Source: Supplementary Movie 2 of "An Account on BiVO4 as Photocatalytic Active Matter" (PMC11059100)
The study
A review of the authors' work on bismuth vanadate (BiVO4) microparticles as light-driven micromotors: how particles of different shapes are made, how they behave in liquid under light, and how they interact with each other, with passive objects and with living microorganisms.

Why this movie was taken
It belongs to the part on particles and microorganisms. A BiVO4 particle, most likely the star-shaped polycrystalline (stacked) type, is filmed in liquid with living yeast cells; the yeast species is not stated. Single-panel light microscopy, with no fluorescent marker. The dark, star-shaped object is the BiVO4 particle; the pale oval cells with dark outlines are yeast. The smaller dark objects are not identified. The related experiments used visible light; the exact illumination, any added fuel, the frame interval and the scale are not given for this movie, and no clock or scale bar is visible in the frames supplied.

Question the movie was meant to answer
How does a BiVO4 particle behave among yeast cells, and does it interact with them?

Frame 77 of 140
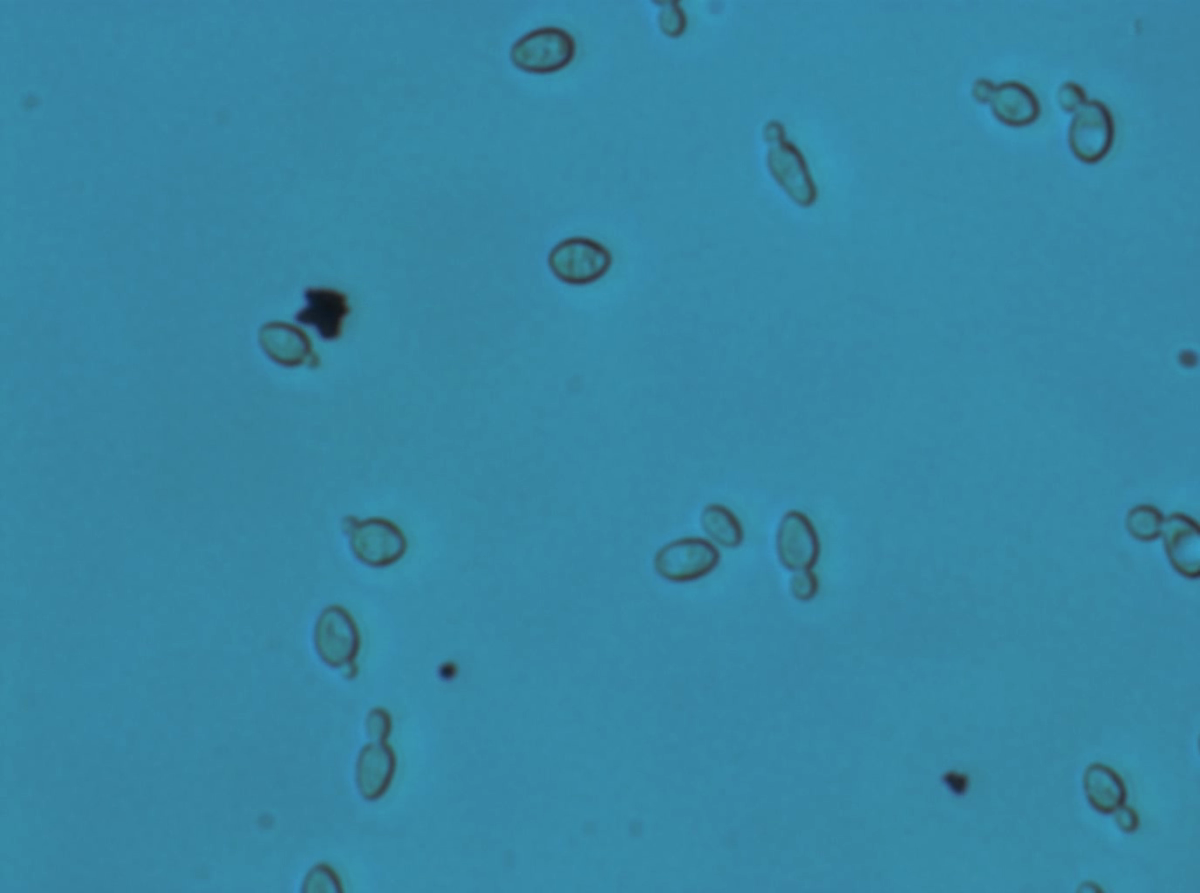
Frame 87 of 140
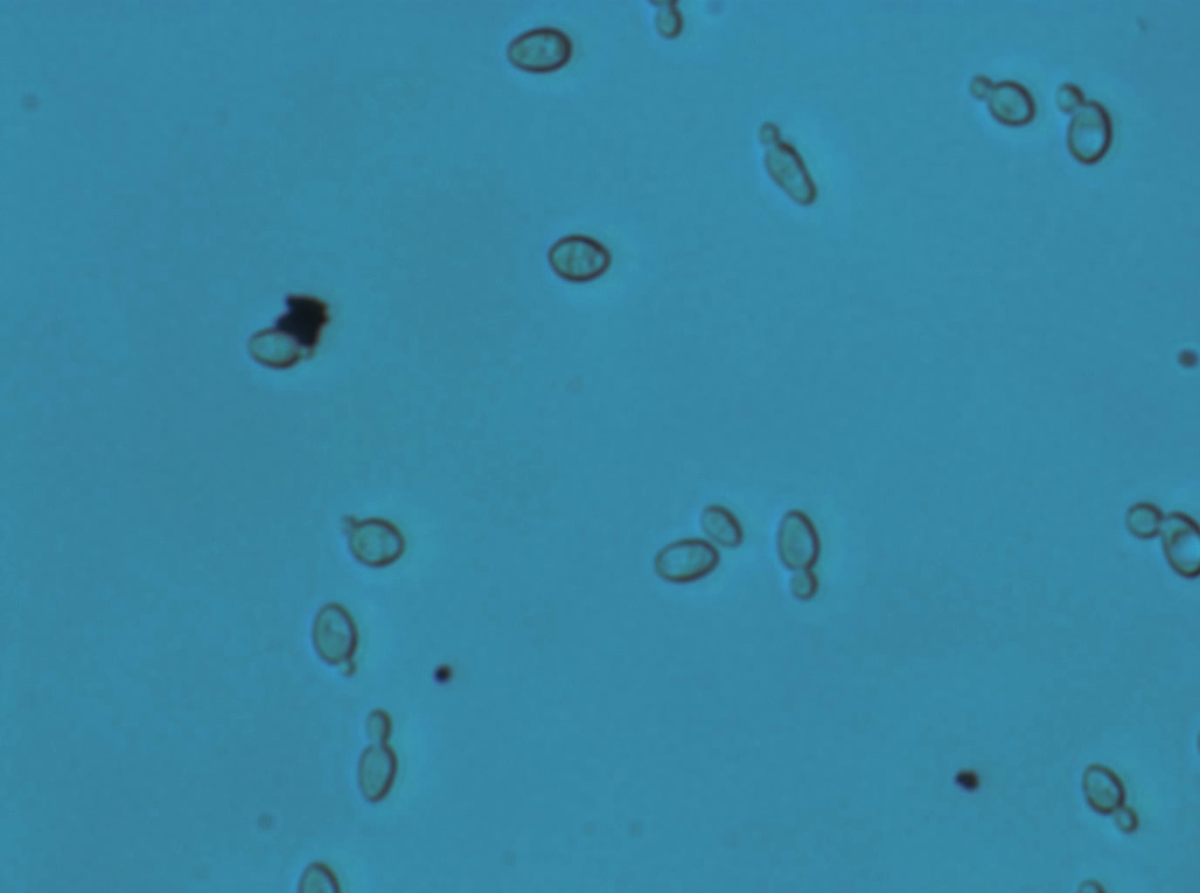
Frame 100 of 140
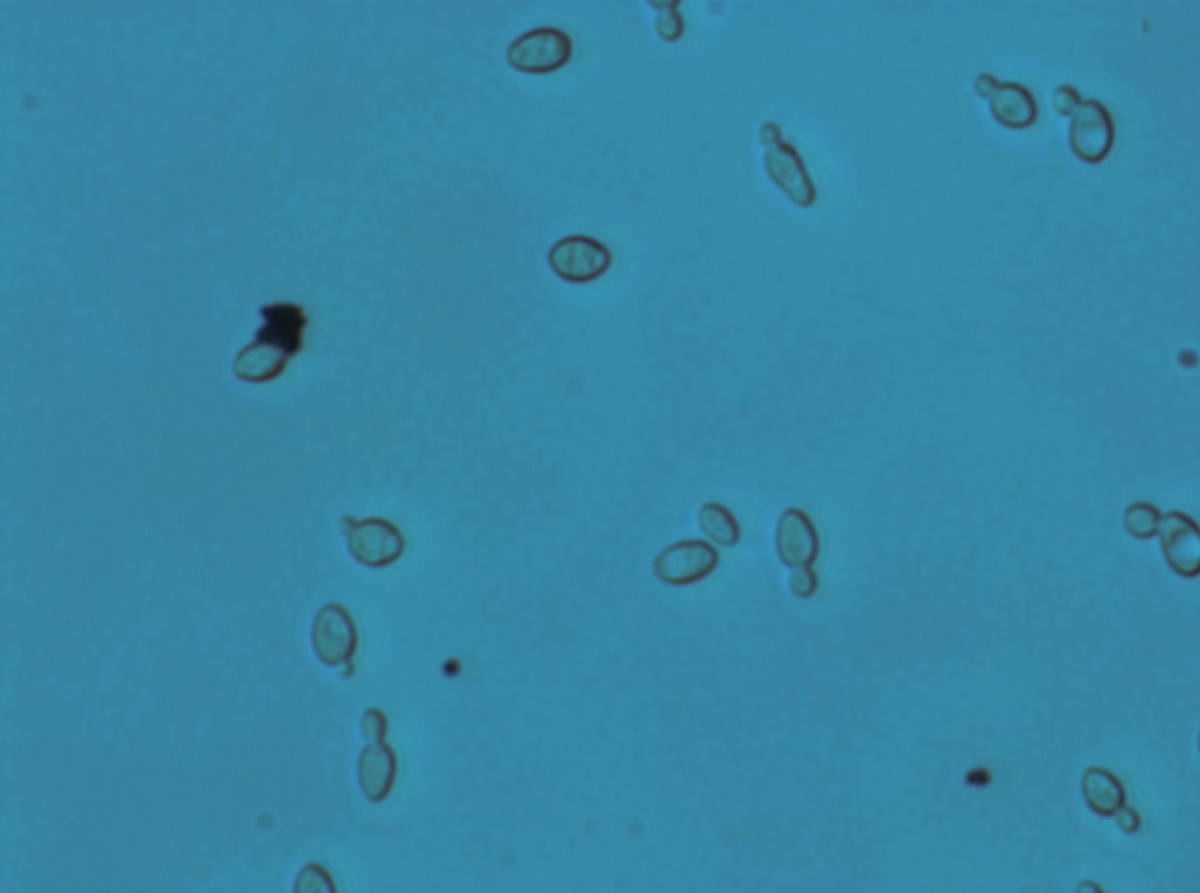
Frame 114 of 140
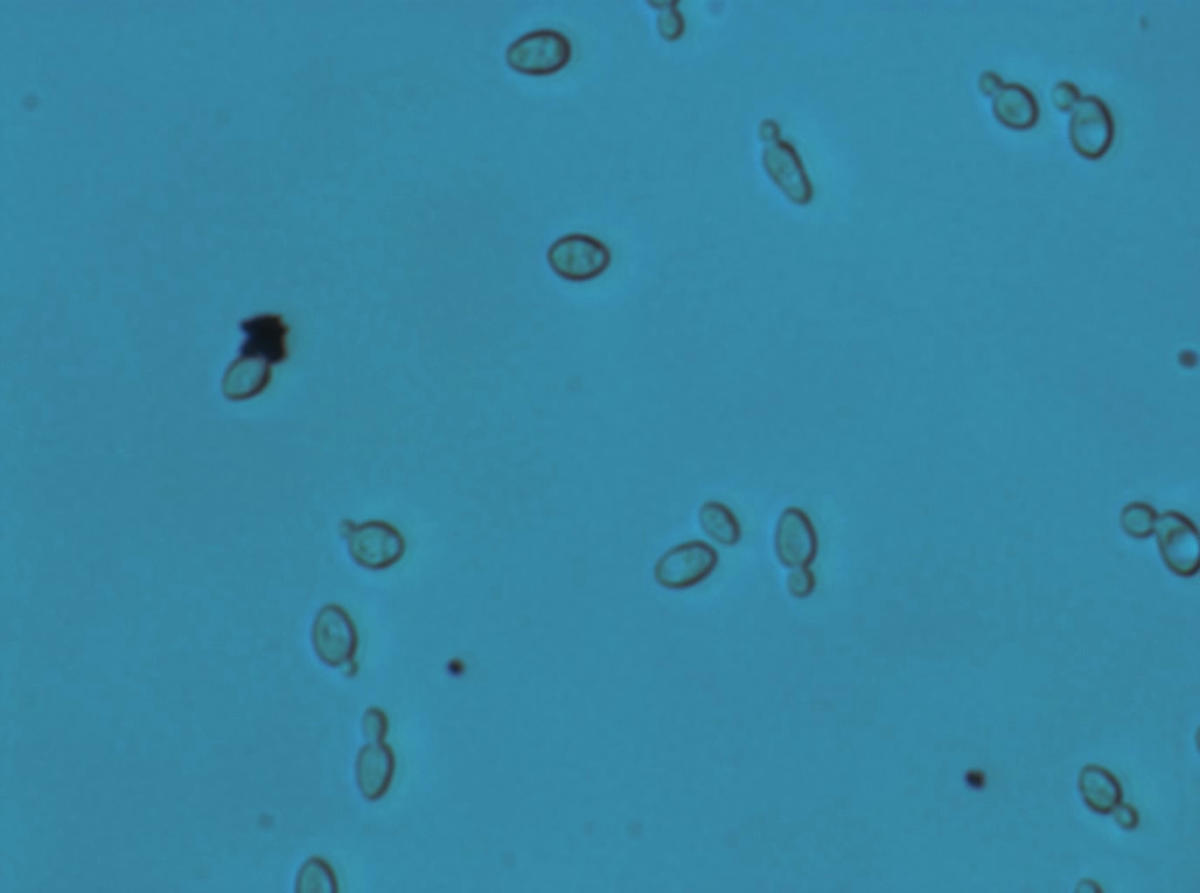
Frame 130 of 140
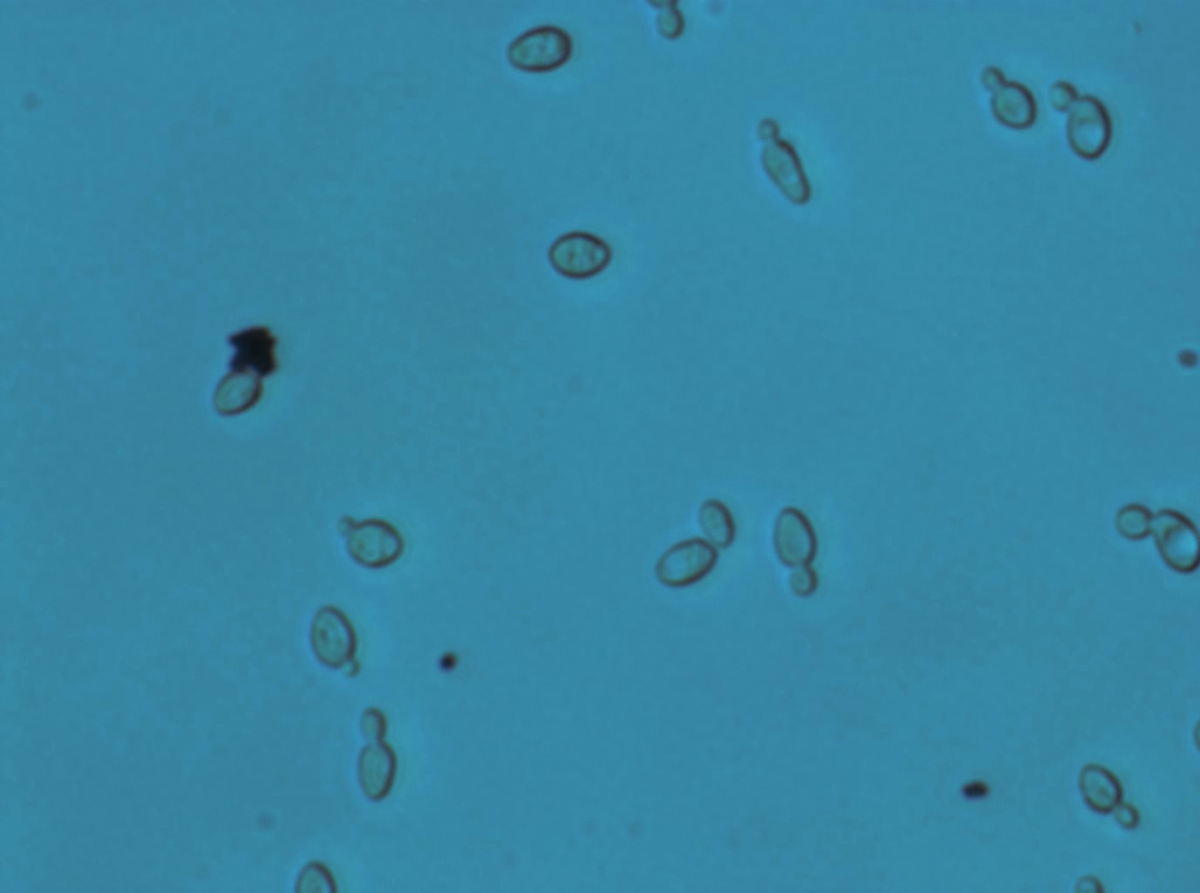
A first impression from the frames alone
The carried yeast turns end-on to the star and stays so on the leading side. Seen: after contact the cell pivots by about 70 degrees, bringing its budded pole against the star. Its long axis ends up roughly along the line of centres and near the direction of travel, and this holds during about frames 114-128. Established mechanics: an elongated body pushed from behind through one offset contact tends to swing aside. Inference: the stable arrangement suggests that two star arms cradle the pole, that the bud acts as a hook, or that weak adhesion or inward flow adds a restoring force. The bud neck could therefore act as a mechanical handle for cargo capture. Against strong bonding, a narrow gap opens after the halt.

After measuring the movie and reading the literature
A captured yeast turns against its star carrier
In one filmed capture, a budding yeast pushed by a light-driven star-shaped particle turned about 70 degrees until its budded end lay against the star; it turned about a point near its own middle instead of hinging on its bud, and what drove the turn is not settled.

This rests on one capture. There is no second yeast movie and no unbudded, dead or inert control, so a special role for the bud cannot be tested here. A mechanical test that I could run came out against my first explanation, as described below.

Seen: a star-shaped BiVO4 particle touches a small-budded yeast at about frame 80 and pushes it until about frame 129. The budded pole turns from +29 to -42.5 deg, about 72 deg, and then holds for frames 114-128. The star itself turns about 30 deg the same way; relative to it the cell turns only 36-38 deg. 'End-on' is loose: the axis stays 24 deg off the line of centres. It lies close to the star's travel direction but about 20-25 deg from the cell's own.

The proposed handle was a hinge at the bud neck. In that case the neck should keep its place on the star. Instead the cell centre keeps its place (1.8 px scatter) while the neck moves about 15 px, and the bud slides under or over an arm. The exact pivot is less certain, since its fitted sideways position shifts from 1.5 to 13.7 px with the frames used. A hinge is excluded for the turning phase; a late catch by the hidden bud is not.

What drives the turn is untested by experiment. I first favoured simple seating between two arms under pushing. A 2D model using the measured star path does not support this: frictionless pushing failed to turn the cell in 6 of 6 settings. Friction gave 13-17 deg, and attraction with friction 28-36 deg. No variant gave 72 deg. Adding a bud increased the turn by 6-9 deg in four of six attraction-plus-friction settings, and had no effect in the other two. The model ignores depth, the glass and flow. A contact with friction, weak adhesion or inward flow is now my leading inference, at about 50%. Rigid bonding from first touch is excluded by the relative turning.

After the halt the distance grows from 43.9 to 49.3 px and a gap opens. The paper's Figure 12a labels its last still as release with light off; the movie has no brightness step.

Figure 12a already shows the turned cell, and the Conspectus graphic draws a similar carrier and cell. The sections on yeast do not discuss orientation and call the mechanism poorly understood. Among other papers opened, the nearest is on interlocking concave active crescents. What remains new is a measured turn and a rejected hinge in one event. Many captures of budded, unbudded and dead cells, with side views, would decide the rest.

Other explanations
1. Pure steric seating between two arms (about 20%). For: the cell faces a concave edge. Against: the model fails in 6 of 6 settings, and a seat started at the observed frame-110 pose drifted back to -28 deg by frame 128 without attraction.

2. Bud neck as hinge during the turn (about 4%). Against: the neck moves about 15 px on the star while the centre scatters by 1.8 px.

3. Bud as a late stop or extra contact (about 15%). For: adding a bud to the attraction-plus-friction model increased the turn by 6-9 deg in the smaller-cell setting and by 7 deg in one of three larger-cell settings. Against: no bud contact in any frictionless run from frame 81; at the frame-110 start the bud moved the end angle to -13, further from the observed -43. The real bud is hidden.

4. Rigid bond from first touch (under 3%). Against: 36-38 deg of relative turning. Late rigid binding is also disfavoured, since a gap opens after the halt.

5. Chance inward pole (untested). The cell's axis was already about 66 deg from the line of centres on the bud side before contact; n = 1.

6. Artefact of drift, splice or fit (about 2%). Against: checks.

The probabilities for items 1-4 and 6 and the best explanation sum to about 94%; the remainder is unlisted causes.

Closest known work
PMC11059100 (opened): nearest. Same capture; the turned cell can be seen in Figure 12a. What is left as new: the measured turn, its split between star and cell, and the rejection of a neck hinge.

PMC11227507 (opened, passages): concave active crescents interlock; a steric-only model reproduces stable pairs, and off-centre contact sets the sense of rotation. Differs: both partners active, no cell cargo. My own steric-only model did not reproduce the yeast turn, so the likeness is only partial.

PMC10497632 (opened, passages): simulated capture and transport of passive rods by a swarm cage. Differs: no single pusher.

PMC9419550 (opened, passages): diffusiophoretic loading of large cargo by TiO2 flocks; no cargo orientation in the passages read.

The original yeast-capture report (ref 20) was not found in searches, so whether it describes the turn is unknown.

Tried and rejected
Pure steric notch seating as the favoured cause: withdrawn after the models. In a check the brightest-threshold mask (area 2258 px) probably included part of the cell, so its results (-23 and +8 deg) were not used. Hinge at the bud neck: rejected for the turning phase. Rigid pair: rejected. Light-off as a brightness step at the halt: none, so the light state comes only from the label in Figure 12a. Repetition: not possible. Star registration before frame 83 had residuals of 6.3-8.6, and 3.8 at frame 83, against 0.3-2.7 later. The pivot scatter was therefore counted from frame 83, but the model in a check starts at frame 81 with the star angle held constant over the poor frames.

